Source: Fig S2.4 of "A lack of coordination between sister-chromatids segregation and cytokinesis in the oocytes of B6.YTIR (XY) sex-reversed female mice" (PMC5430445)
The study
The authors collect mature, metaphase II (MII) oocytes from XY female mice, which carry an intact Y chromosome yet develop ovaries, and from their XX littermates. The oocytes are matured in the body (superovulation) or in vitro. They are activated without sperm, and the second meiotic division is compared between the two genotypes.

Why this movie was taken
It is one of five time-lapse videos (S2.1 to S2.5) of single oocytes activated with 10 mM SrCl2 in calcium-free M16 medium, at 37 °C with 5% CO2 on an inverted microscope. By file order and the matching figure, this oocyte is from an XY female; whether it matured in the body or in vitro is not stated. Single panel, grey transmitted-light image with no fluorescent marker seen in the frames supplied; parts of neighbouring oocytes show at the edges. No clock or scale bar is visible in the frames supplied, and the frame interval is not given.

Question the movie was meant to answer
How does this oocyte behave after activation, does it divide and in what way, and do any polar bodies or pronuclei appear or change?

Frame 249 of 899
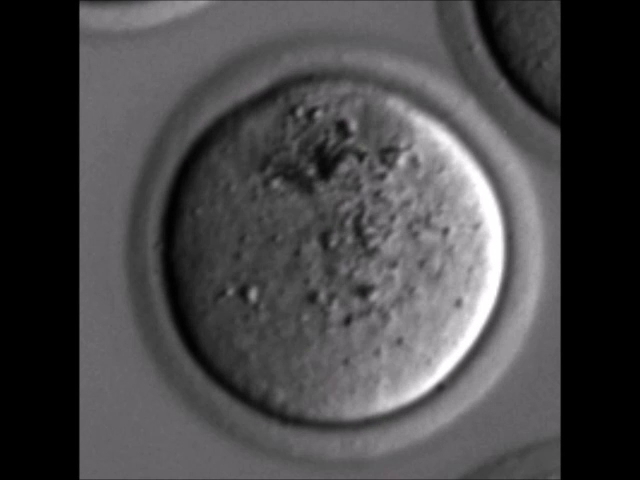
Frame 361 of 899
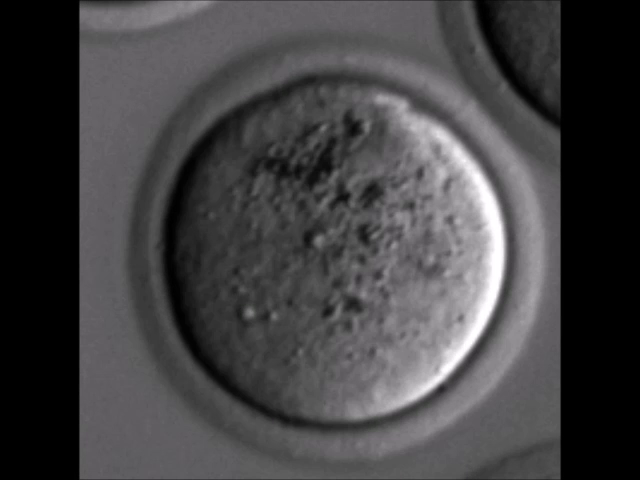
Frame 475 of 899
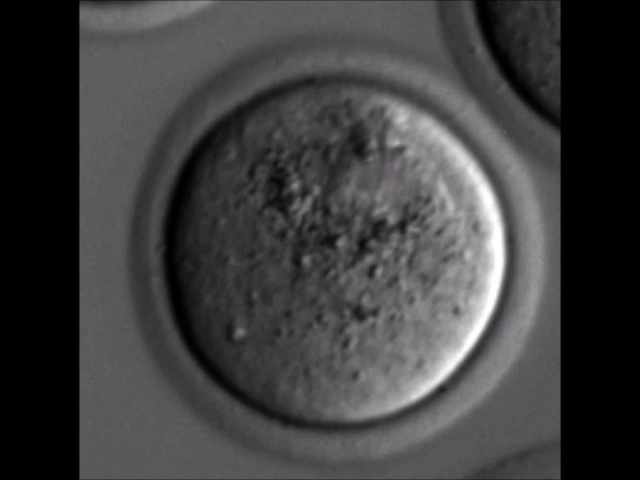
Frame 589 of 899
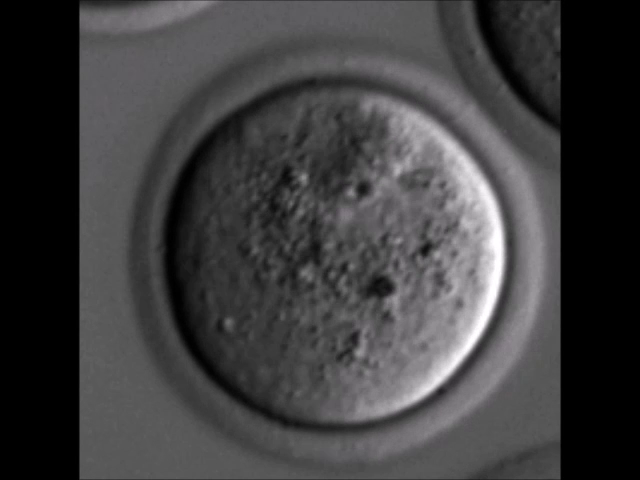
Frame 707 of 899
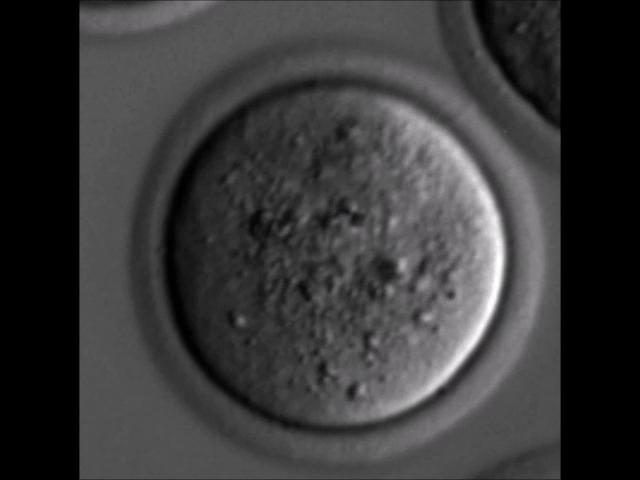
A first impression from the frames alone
A smooth, organelle-excluding domain travels from the failed furrow to the egg's centre, then refills with granules. Seen: a granule-poor zone lies beneath the notch by about 306-357, widens with vesicles around it by 433-509, sits deeper at 560-636 and is lost among granules by about 687-707. By eye it moves inward by very roughly a quarter of the egg's diameter. Known: spindles and forming pronuclei exclude large organelles, and pronuclei normally move inward. Inference: this could be the whole spindle detaching from the cortex after failed cytokinesis and disassembling deep in the egg, or an abortive nuclear region. Its angular edge at 611-636 and lack of nucleoli fit a mature pronucleus poorly. Cortical detachment could explain the furrow losing its support.

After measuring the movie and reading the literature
Clear zone drifts inward after egg division fails
In one activated egg from an XY female mouse that did not expel a second polar body, a patch with few granules drifted from near the surface part of the way to the centre and then shrank; it may be the displaced spindle or its remains, or a gap carried by inward flow, and this unlabelled film cannot tell which.

The tests that would identify this zone, namely tubulin, DNA and membrane labels in depth, cannot be run on this unlabelled single-plane film. What follows concerns one egg.

After strontium activation, an egg should keep its spindle at the surface and push half the chromatids into a second polar body. The authors list this XY egg as extruding none and forming multiple pronuclei.

The inward drift is real in 1 of 1 egg. The outline is nearly fixed. Between frames 305 and 689 the granule-poor zone moves about 100 px net, with 57 px of radial approach on a 344 px egg, from 0.75 to 0.42 of the radius. It does not reach the centre. Of 150 random peripheral tracks, six came close to this and all six ended on the same zone; this shows no second gap behaving so, but also that the tracker converges there. The file holds 98 distinct images, so the event covers about 42 time points.

Granules on both sides slope inward with it. Image correlation gives about 2 px per source interval along the axis and zero in the flanks and lower egg; shuffled pairs gave no peak and an imposed shift was recovered. This argues against drift or rolling.

Other measurements weaken the finding. The zone is only a local low; a low-texture point exists before frame 306; its area fluctuates; and although the contiguous area falls to 85-255 px2 by frames 681-735, texture at frame 689 is still 0.68 of the median. Refilling is therefore partial. Its strict height is about a tenth of the egg's diameter, thin for a spindle.

What is it? Labelled XY spindles in Fig. 6 leave the cortex and separate chromatids inside, and the text says so for XY eggs. This makes a displaced spindle or its remains the leading idea, at about 40%. The timing is awkward: those spindles break up or vanish by 60-110 min, while this zone would last to about 230 min on an assumed 5 h film. A gap carried by inward flow, perhaps with a furrow fold at its sharp upper edge, and early pronuclei remain open. Inward flow after activation is already published and linked to furrow contraction (PMC8448345). That losing the spindle made the furrow fail is untested.

No similar zone was seen by eye in 0 of 5 other movies; none was measured and S3.2 was not opened. The paper does not mention the zone, but its likeliest cause is the paper's own result. All that is new is its measured drift in one unlabelled egg.

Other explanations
1) A passive gap carried by inward cytoplasmic flow, with or without a fold of the failed furrow: about 30%. For: bounding granules move with it; PMC8448345 reports flow reversing inward after activation and links this to furrow contraction; the bright edge traces towards the notch. Against: vesicles stay outside while the zone widens, and no other peripheral gap travelled this way. 2) Forming pronuclei before nucleoli show: about 20%. For: the legend says this egg formed multiple pronuclei; mean XY pronuclear timing read from Fig. 5C is about 180-205 min. Against: angular outline, no nucleoli, and it fades, which a pronucleus would do only by leaving focus. 3) Focus change or rolling of the whole egg: about 5%. Against: stable outline and motion confined to the axis; a slow change of depth of the zone itself is not excluded and could explain its shrinkage. 4) Something else: about 5%. Drift and duplicated frames as the cause of the movement are rejected.

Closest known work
PMC5430445 (source, opened): same strain; labelled XY spindles leave the cortex and chromatids stay inside; differs in giving no label, measurement or mention of the clear zone in this egg. PMC8448345 (opened at passages): activated mouse MII oocytes show inward-reversed streaming by PIV, linked to furrow contraction; same direction of flow, but those control eggs complete the polar body. What is left as new: only the measured inward drift of an unlabelled granule-poor zone in one egg with a failed furrow. PMC3072972 and PMC6168559: search abstracts only, not opened (Arp2/3 in oocyte division; spindle pushed outward into the cortex in meiosis I).

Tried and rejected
Egg drift, duplicated frames and whole-egg rolling as the cause of the motion. The first flow grids were noisy off the axis, and the null step in a check crashed; the pooled regions of a check replace them. Hints of return flow at the flanks in checks came out as 0 when pooled and are not claimed. The tracker slips near frame 441 and moves little after about frame 533, so net displacement is secure but speed over time is not. No flow or texture measurement was made in other movies, so specificity to XY eggs or to failed furrows is untested. Correction to my first draft: 100 px is net displacement, not path length, and refill is partial.

